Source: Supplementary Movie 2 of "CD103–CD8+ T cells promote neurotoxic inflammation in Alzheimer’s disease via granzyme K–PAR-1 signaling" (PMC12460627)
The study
The authors compare CD8+ T cells in the brains of 3xTg-AD mice (an Alzheimer's disease model with amyloid and tau pathologies) and wild-type mice, and test in culture whether granzyme K (GrK), a protease made by some of these T cells, acts on neurons and whether the receptor PAR-1 is involved.

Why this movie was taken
It is the GrK-alone condition of a three-movie set; the others are untreated neurons and GrK plus the PAR-1 inhibitor SCH79797. Primary hippocampal neurons from newborn 3xTg-AD mice, cultured for about two weeks, were loaded with BioTracker 609 Red Ca2+ AM dye (red, reports intracellular calcium) and given 150 nM purified active GrK. No T cells are described as added in this condition. Single panel: red fluorescence over a greyscale transmitted-light image. Wide-field, 20x objective, one image every 10 min for 5 h according to the methods; the printed clock runs from 0:00 to 300:02 (read as min:s). The scale bar is unlabelled; the related figure panel gives 20 µm, so its length here is unsure.

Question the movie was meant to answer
Does intracellular calcium signal in the neurons change over 5 h with GrK, and if so when and in which cells?

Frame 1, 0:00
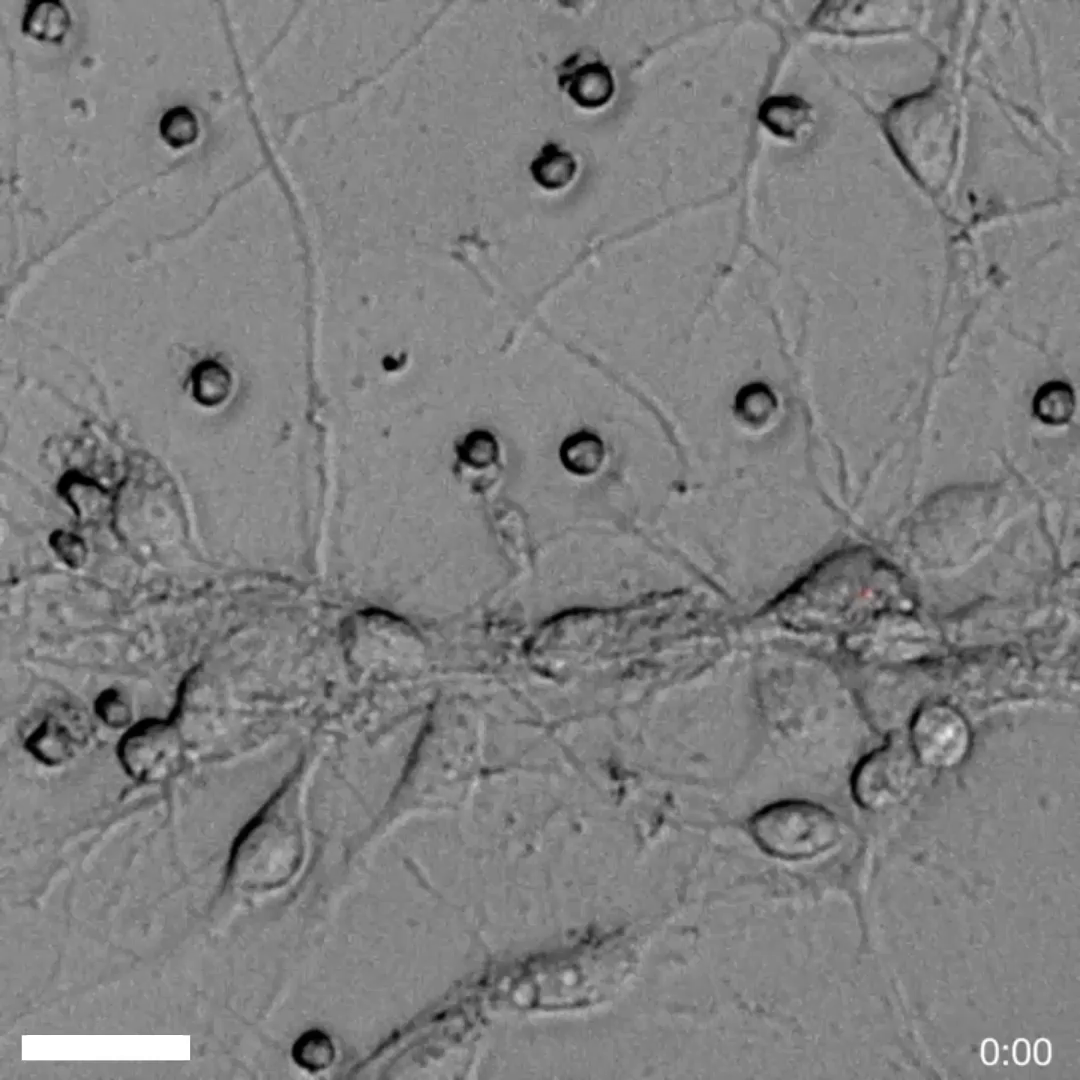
These hippocampal neurons have grown into a network, their cell bodies gathered along a thick bundle of processes from which thin, branching neurites reach across the open substrate. Some flatter cells may be glia, which often persist in such cultures. The small, round, process-free bodies are probably dead or dying cells left from culture, since no T cells are described as added.

Resting neurons generally hold cytosolic calcium near 100 nM, about ten thousand times below the level outside, by pumping it out of the cell and into the ER. Granzyme K could disturb this balance by cleaving PAR-1: in other cells, the cut exposes a tethered ligand that drives Gq, IP3 production and ER calcium release, and PAR-1 signalling can also enhance NMDA-receptor currents. This condition alone cannot establish that route. Ten-minute sampling will also miss most spikes and brief transients, so the dye will mainly reveal sustained elevations.

At the start, the neurons show almost no calcium signal above the display threshold, consistent with low resting calcium. One faint spot lies within a granular, wedge-shaped cell body on the bundle; it could be local calcium or dye trapped in an organelle. Several somata have smooth outlines and continuous neurites, so much of the network looks structurally intact.

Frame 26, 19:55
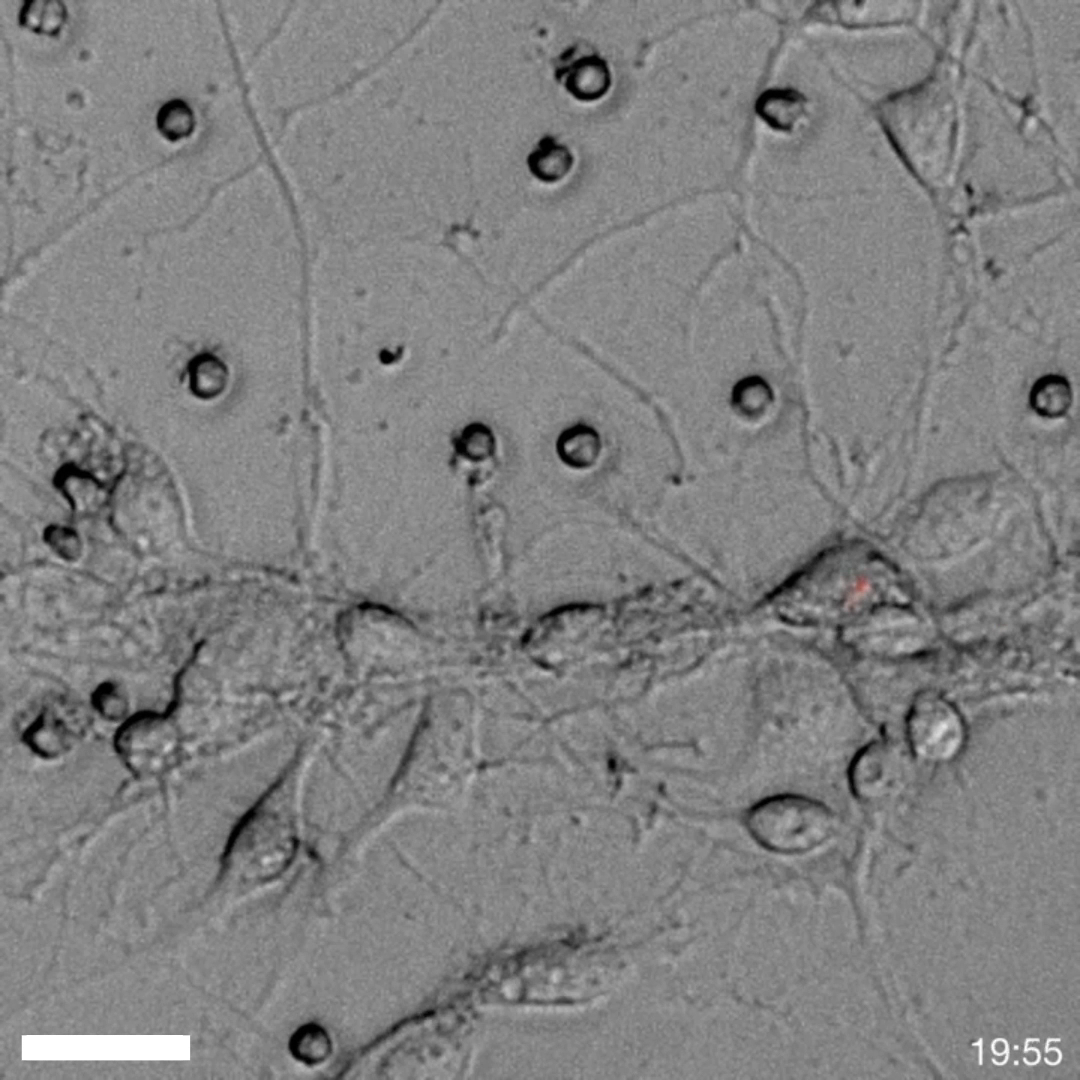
Calcium handling is still holding across nearly all the network after about 20 min with granzyme K: the other somata, the bundle and the neurites stay below the display threshold. The exception is the granular, wedge-shaped cell, where the faint spot has become a small, brighter cluster. Because it persists and remains confined to one part of the soma, it looks more like dye in an organelle or a local store than a cell-wide calcium rise. Early calcium dysregulation in this already granular cell is possible, but one cell cannot show that the protease caused it.

The neurons are also remodelling. The teardrop-shaped neuron below the bundle changes its outline and shows a short side projection, while several fine neurites shift position. This probably reflects ordinary cytoskeletal motility, although slight refocusing may exaggerate it. Main processes stay continuous, with no obvious swelling or beading. The round bodies keep their form, supporting the view that they are inactive remnants.

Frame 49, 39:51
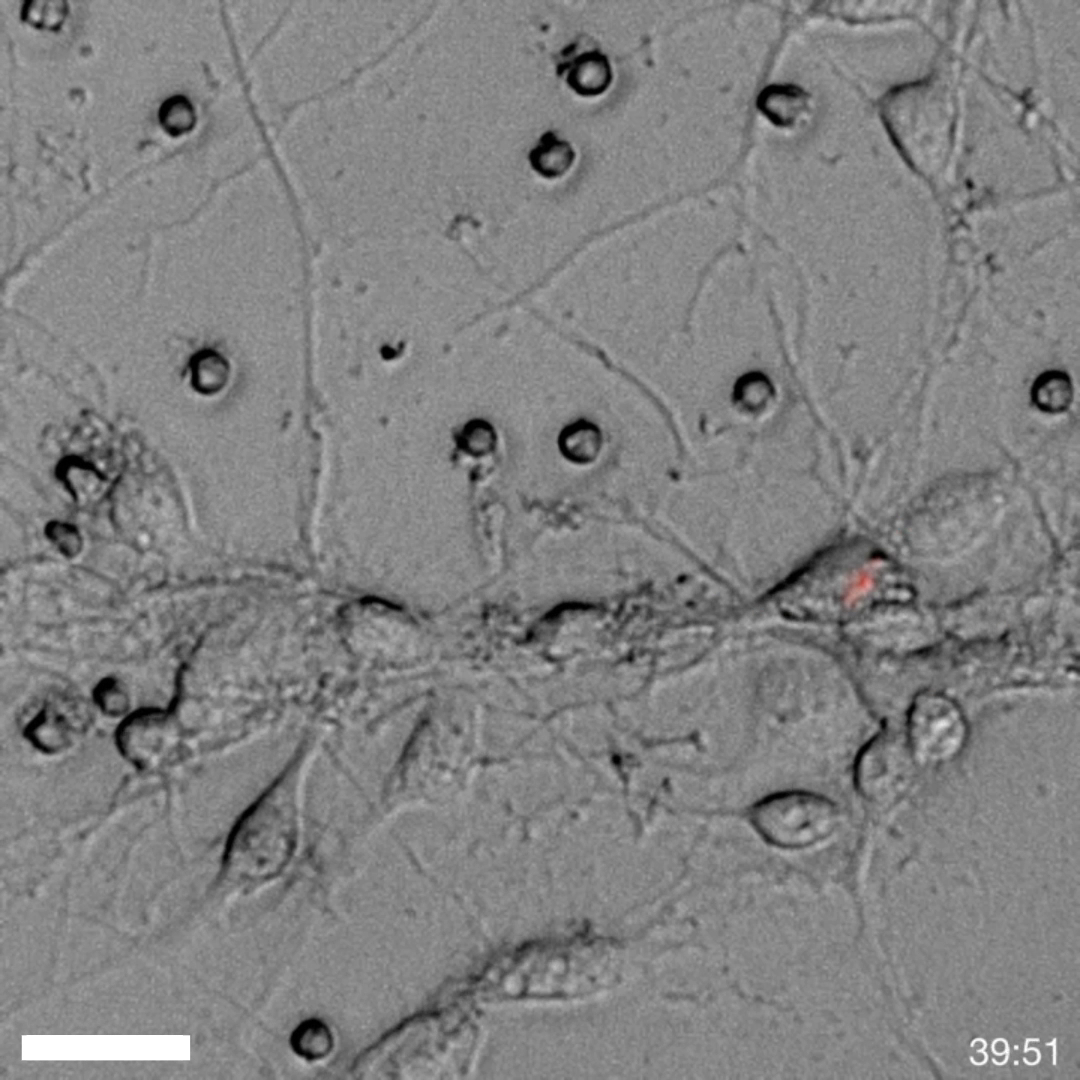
The granular, wedge-shaped cell is still gaining calcium-dye signal. Its small cluster has lengthened into a brighter streak, but most of its soma and all its processes remain below threshold. A signal that builds and stays on for tens of minutes is not a single spike, and the growth makes a fixed deposit of trapped dye less likely. The cell may be accumulating calcium in mitochondria or ER, or its organelles may still be taking up dye; intensity alone cannot separate these. Its edge facing the neighbouring large cell also changes, with dark, vesicle-like structures more distinct, which could fit early stress in this cell.

The other neurons show no sustained calcium rise after 40 min of granzyme K, so there is no network-wide response yet. They stay motile: the teardrop-shaped neuron loses most of its short side projection, and a granular, ruffled patch appears at the far end of a process reaching from the bundle beside the wedge-shaped cell, possibly a growth cone or a glial edge.

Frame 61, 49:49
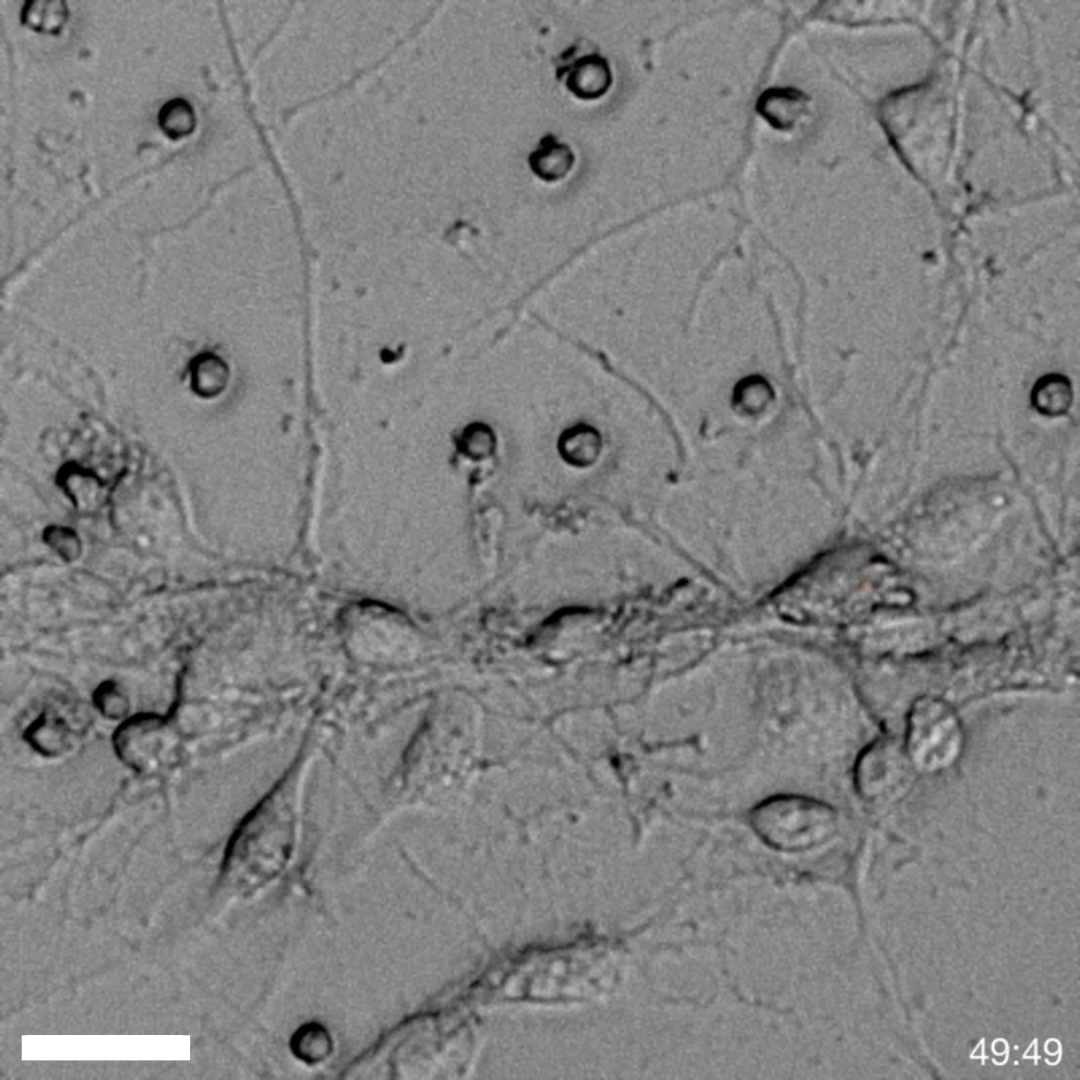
The granular, wedge-shaped cell has lost most of its calcium-dye signal: the streak is reduced to a faint speck at the same place in the soma. The fall is already complete early in this interval and the speck then barely changes, though ten-minute sampling cannot show how fast it happened. The cell keeps its outline, processes and vesicle-like structures, so rupture with dye leakage is unlikely. It may have released or pumped out a local calcium load, for example from mitochondria or ER. A small organelle moving out of focus could look the same, since focus shifts slightly here. The earlier reading of progressive accumulation is therefore too strong; the signal is reversible or focus-dependent, and trapped dye is again plausible.

Everywhere else, neurons remain below threshold after 50 min of granzyme K, with continuous neurites. The teardrop-shaped neuron still reshapes its base, extending a short, fine projection, so its cytoskeleton remains active without a sustained calcium rise.

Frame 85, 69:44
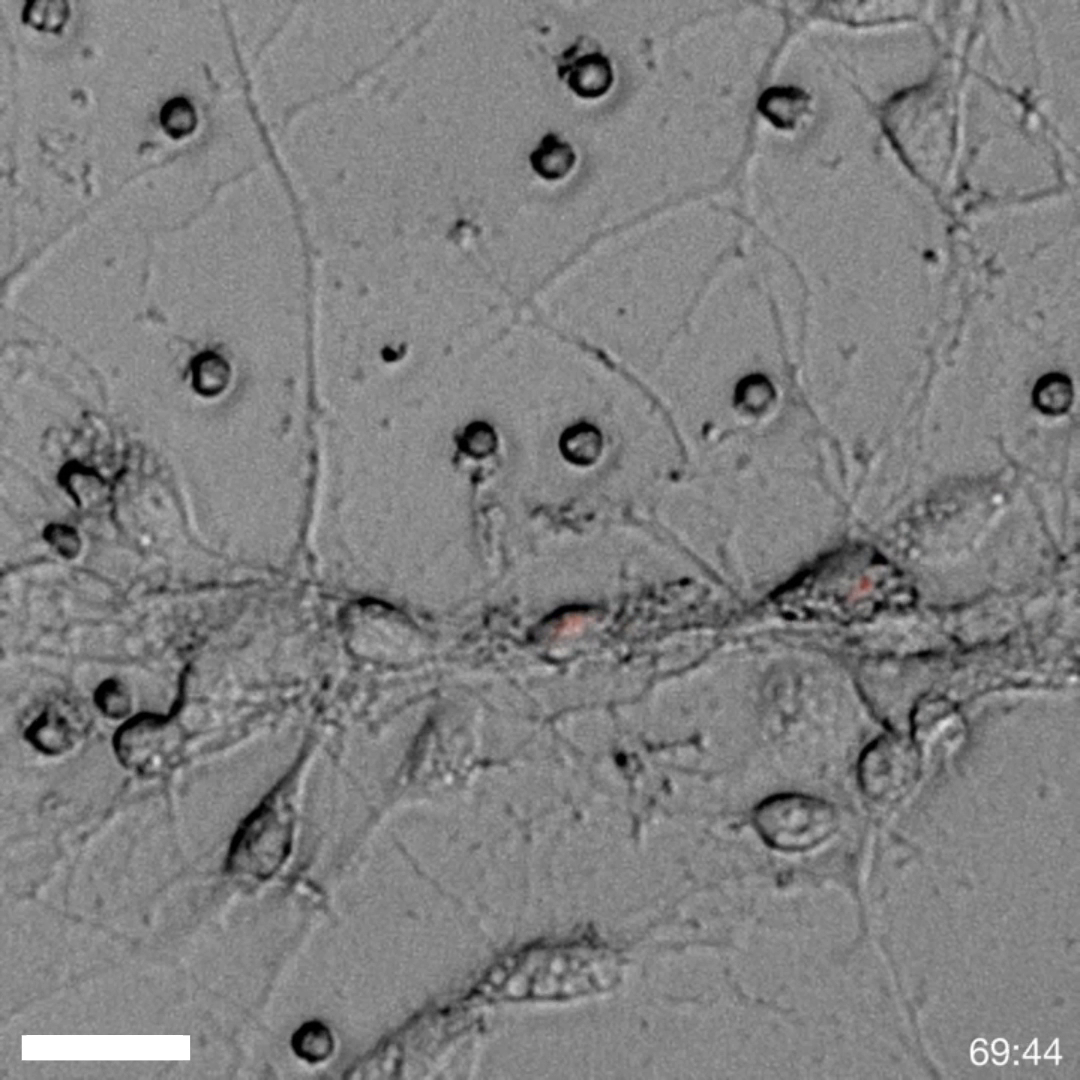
A second cell on the bundle, an oval, probably neuronal soma beside the wedge-shaped cell, has had the first cell-wide calcium rise. It was below threshold at 49:49, then signal filled most of its soma by 51:04, with a faint streak just beyond it in the adjoining granular stretch. By 61:01 it had fallen to a weaker, patchy signal that remains at 69:44. The steady levels between these steps reflect held ten-minute samples, so neither the true peak nor the speed is known. The cell keeps its outline, so it probably cleared much of the load through membrane pumps, exchangers and ER or mitochondrial uptake, though incompletely. PAR-1-driven store release or calcium entry could explain the rise, but so could spontaneous activity or stress.

The wedge-shaped cell's spot brightens again in the same place, so its earlier loss was temporary; fluctuating local calcium or focus remains possible. The teardrop-shaped neuron stays below threshold but is contracting: it has drawn in its spread base since the start, and its soma has become narrower with a much thicker dark rim. It is probably pulling its cortex inward or losing attachment before any detectable calcium rise. Other neurons stay dark: the response is cell by cell, not network-wide.

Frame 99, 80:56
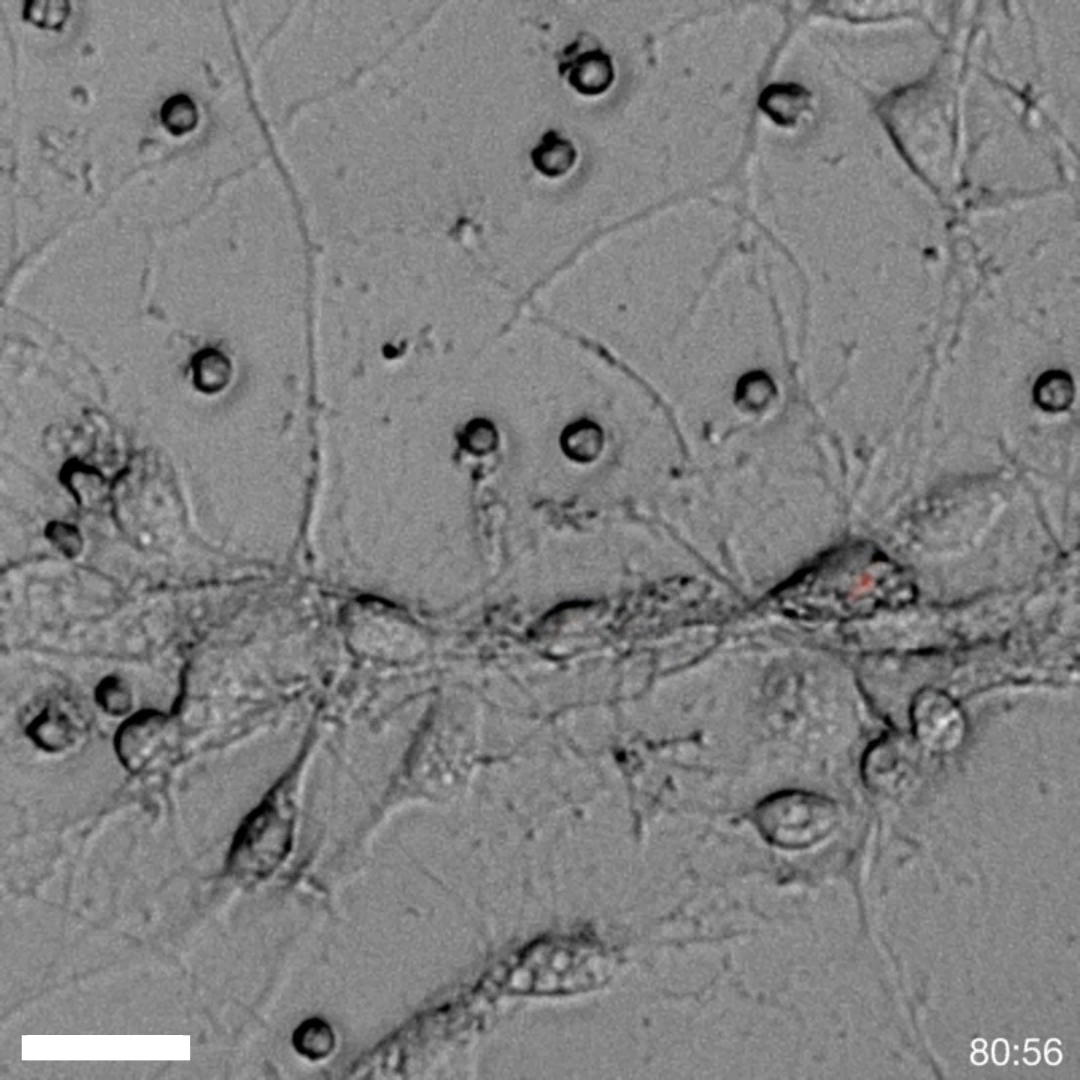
The oval soma on the bundle has nearly completed its recovery, so its cell-wide calcium rise was a transient rather than the start of irreversible overload. Most of the remaining signal is gone by 70:59, and only a faint trace persists to 80:56. The rise was therefore detectable for roughly 20 min, although sparse sampling could join several bursts into one apparent event. The cell keeps its outline, and the neighbouring wedge-shaped cell stays bright, which argues against rupture or general bleaching. Pumps and exchangers in the plasma membrane, with ER and mitochondrial uptake, probably restored low calcium.

The wedge-shaped cell holds its signal in the same small part of the soma without spreading, again favouring an organelle store or trapped dye over a cytosolic rise. Other neurons remain below threshold with continuous main processes. After about 80 min of granzyme K, the culture shows one reversible cell-wide response and no lasting network-wide rise.

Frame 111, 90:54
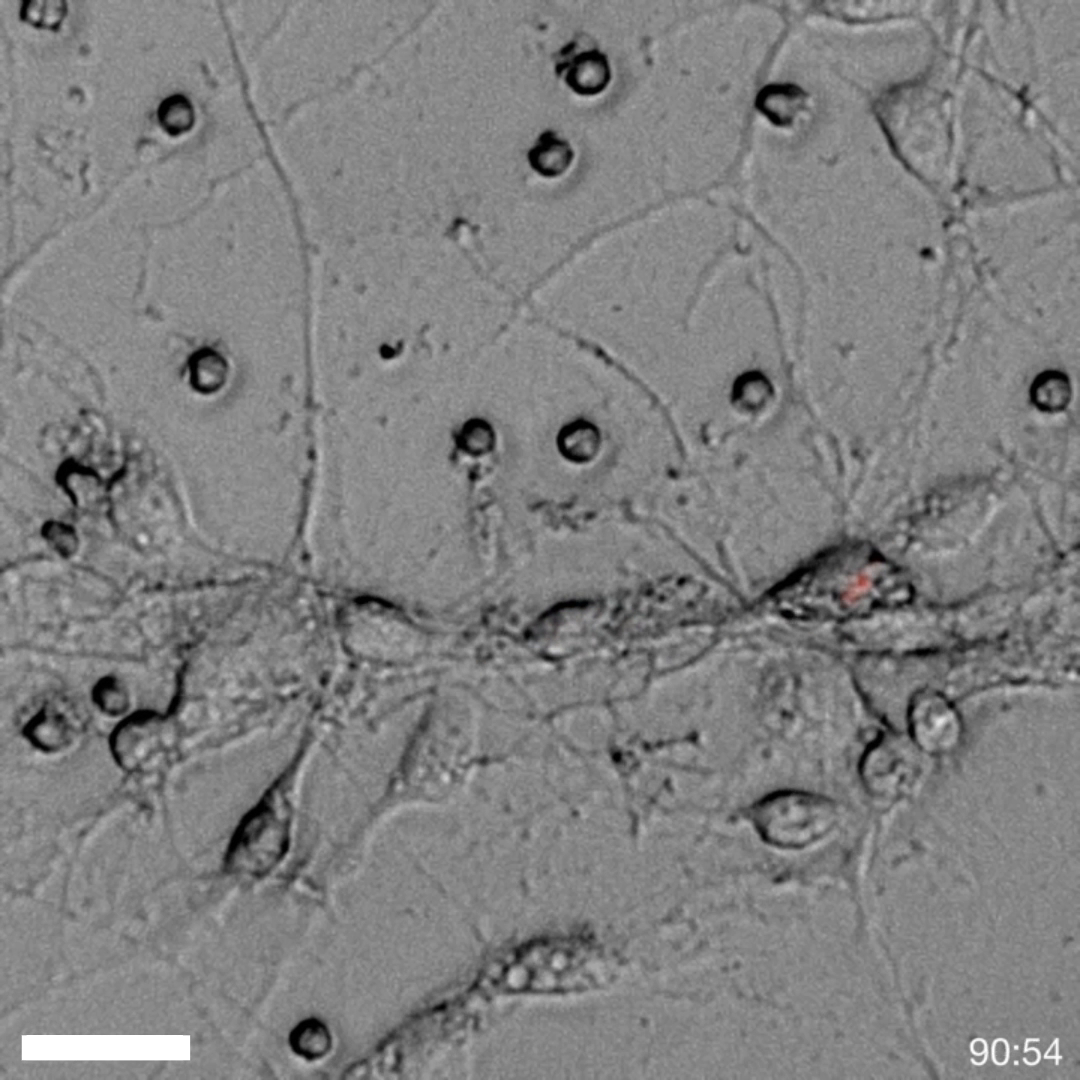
The oval soma on the bundle appears to have finished clearing its calcium: the faint trace left at 80:56 is below threshold by 90:54, and the cell keeps its outline and its place among the processes. Its rise is therefore reversible down to the detection limit, which suggests that its membrane pumps and energy supply still work. Below threshold need not mean exactly back to resting level, however.

The wedge-shaped cell moves the other way at the same sampling step: its signal strengthens by about half and covers more of the same small part of the soma, without spreading into the rest of the cytosol. Since the two neighbours change in opposite directions, a field-wide change in brightness is unlikely. A fluctuating store or gradual dye uptake in its organelles would fit better than a loss of cytosolic calcium control.

No other cell has joined in, so after about 90 min of granzyme K there is still no sustained network-wide rise. Main neurites and the fine branches above the bundle keep their courses, with no sign of retraction.

